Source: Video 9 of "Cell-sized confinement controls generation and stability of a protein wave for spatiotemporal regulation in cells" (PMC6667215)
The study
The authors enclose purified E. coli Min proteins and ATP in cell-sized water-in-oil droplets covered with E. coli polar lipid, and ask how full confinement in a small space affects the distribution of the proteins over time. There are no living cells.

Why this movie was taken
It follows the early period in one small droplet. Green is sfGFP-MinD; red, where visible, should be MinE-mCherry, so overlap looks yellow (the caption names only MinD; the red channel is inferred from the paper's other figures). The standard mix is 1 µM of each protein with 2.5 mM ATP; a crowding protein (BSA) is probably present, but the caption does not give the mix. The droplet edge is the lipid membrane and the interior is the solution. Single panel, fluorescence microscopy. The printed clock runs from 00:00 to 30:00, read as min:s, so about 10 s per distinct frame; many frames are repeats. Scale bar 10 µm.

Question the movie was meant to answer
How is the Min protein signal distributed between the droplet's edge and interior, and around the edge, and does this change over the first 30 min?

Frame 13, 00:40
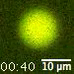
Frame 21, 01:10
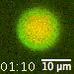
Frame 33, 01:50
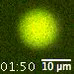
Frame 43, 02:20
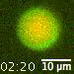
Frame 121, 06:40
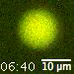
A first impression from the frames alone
Side-switching grows as an every-other-pulse alternation inside the whole-edge pulses. Frames: in the right-edge kymograph the early MinD bands alternate in strength, stronger near frame 43, weaker near 65, stronger near 87, weaker near 110, then very strong from about frame 126. The favoured starting sides alternate in step: lower right at 02:20, and left to upper left still dominant at 06:00. Side-switching therefore does not begin abruptly at 07:00. Established knowledge: a spatial mode that flips sign on each cycle of a periodic state is a period-doubling instability, and its bias should grow by a constant factor per pulse until it saturates. Inference: the pulse keeps time while the membrane or lumen remembers the last side. This predicts a measurable growth factor, which the movie could give directly.

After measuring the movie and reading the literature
Side-switching starts slightly before even pulsing ends
In one cell-sized droplet, bacterial Min proteins already land unevenly on the surface one or two pulses before obvious side-to-side switching, first favouring one side and then the opposite, but a longer, steadily growing alternation in the earlier pulses could not be established.

First, what went against the claim. The reader proposed that side-switching grows, flipping every pulse, by a constant factor from early on. The constant factor fails: bias sizes in the first seven full pulses are 0.16, 0.09, 0.05, 0.10, 0.15, 0.46 and 0.59, falling before rising. Alternation over the five pulses before the switch is not significant in any of 18 analysis variants (p 0.057 to 0.88). The first two pulses favour similar sides every time. The third pulse reverses on the main and outer rings and after recentring, but not on an inner ring or after a half-pixel shift. Only one droplet and one onset exist in the material: none of four other experimental movies includes the onset.

What stands is smaller. After removing repeated frames, MinD at the edge shows measurable unevenness during pulses that look whole. The last such pulse, at 05:50, favours the upper left. It opposes the pulse before it and the first clearly one-sided pulse at 07:00, which in turn opposes the next, in 18 of 18 variants. The first reader's kymograph strengths also match what I measure. So switching does not start from nothing at 07:00; it is visible one pulse earlier, in two consecutive reversals ending at the switch.

The simplest explanation is the paper's own: a one-sided wave mode grows and replaces the uniform pulse. Figure 9 appears to show this droplet, its uneven last pulse included, and the simulation below it also becomes uneven before switching. The paper does not remark on it. I therefore class the main result as in the source paper, although plotted rather than stated.

One feature may be worth another look. The interval between returns slips smoothly from 77 to about 65 s across the switch, so each side is later served every second pulse. Read by eye, the published simulation instead has poles spaced about as far apart as pulses. A period-doubling would explain the experiment, but so could a separate one-sided oscillation of about twice the period, which the paper's frequencies and the 165 s rotation allow. I give period-doubling about 0.27-0.30. The cause of the reversal, including any memory held by MinE, is untested.

Related papers report the same mode changes in droplets or liposomes, but the passages I read contain no pulse-by-pulse bias. Many droplets, faster frames and raw images would decide.

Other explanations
1. Independent one-sided oscillation with its own period, read out only when MinD is bound. For: the paper's linear theory gives l=0 and l=1 different frequencies, about 0.37-0.41 and 0.23-0.25; the later rotation takes 165 s. Against: no jump in pulse interval at the switch; P4-P7 nearly opposite each time. Cannot be excluded with so few pulses: 40%.
2. Irregular early bias (noise or preparation) in P1-P4, instability visible only at P5-P6. For: P1-P2 do not alternate, P3 depends on the ring, P1-P5 not significant in any variant. Against: P2 and P4 share a direction, and P2-P6 is 0.009 on the main ring. 50%; it can hold together with the best explanation or with rival 1.
3. Half-pixel centring error, drift or fixed gradient. It does change P3, so it can account for the weakest reversal; it cannot produce P4-P7, which survive all centres. 3% for P4-P7, about 40% for P3.
4. Compression, repeats, clipping: repeats removed; about 1% of green pixels clipped over the frame, text included. 2%.
5. Wave axis tilting out of the imaged plane could change the apparent growth; not excluded.

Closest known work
Nearest: PMC6667215 (opened), same droplet and transition; what is left as new is only the measured bias of P5 (and perhaps P2-P4) and the unchanged pulse rhythm through the switch.
PMC9177070 (opened by passages): same group; cites pulsing to standing to travelling, and counts when standing waves turn into travelling ones; no pulse-by-pulse bias found.
PMC6823393 (opened): liposomes switching from pulsing to other modes, kymographs in its Fig. 4 (caption and text read, figure not seen); no growth or alternation analysis in the text read.
PMC8175580 (opened by passages): homogeneous blinking and lateral modes coexist and compete; not one droplet pulse by pulse.
PMC9569390 and PMC7842281, opened by passages: mode classes and FtsZ-driven mode selection.
Searches for period-doubling found no match. Zieske 2016 and Litschel 2018 were not opened.

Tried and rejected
Constant-factor growth P1-P6: fails. Fixed offset plus alternating growth: up to 3.4 sigma misfit. Alternation P1-P5 against random directions: not significant in 18 of 18 variants. My earlier statement of alternation from P2 onward for at least four pulses is withdrawn, because a half-pixel shift or an inner ring removes the P3 reversal. MinE memory in red: edge bias no larger than the gradients. Replication in videos 1, 3, 6, 7: none starts pulsing; video 3 has two droplets already in standing oscillation, video 1 shows static rings. Video 8 timing: camera rotation aliases with the wave. The simulated spacing was read by eye from Figure 9, not measured.

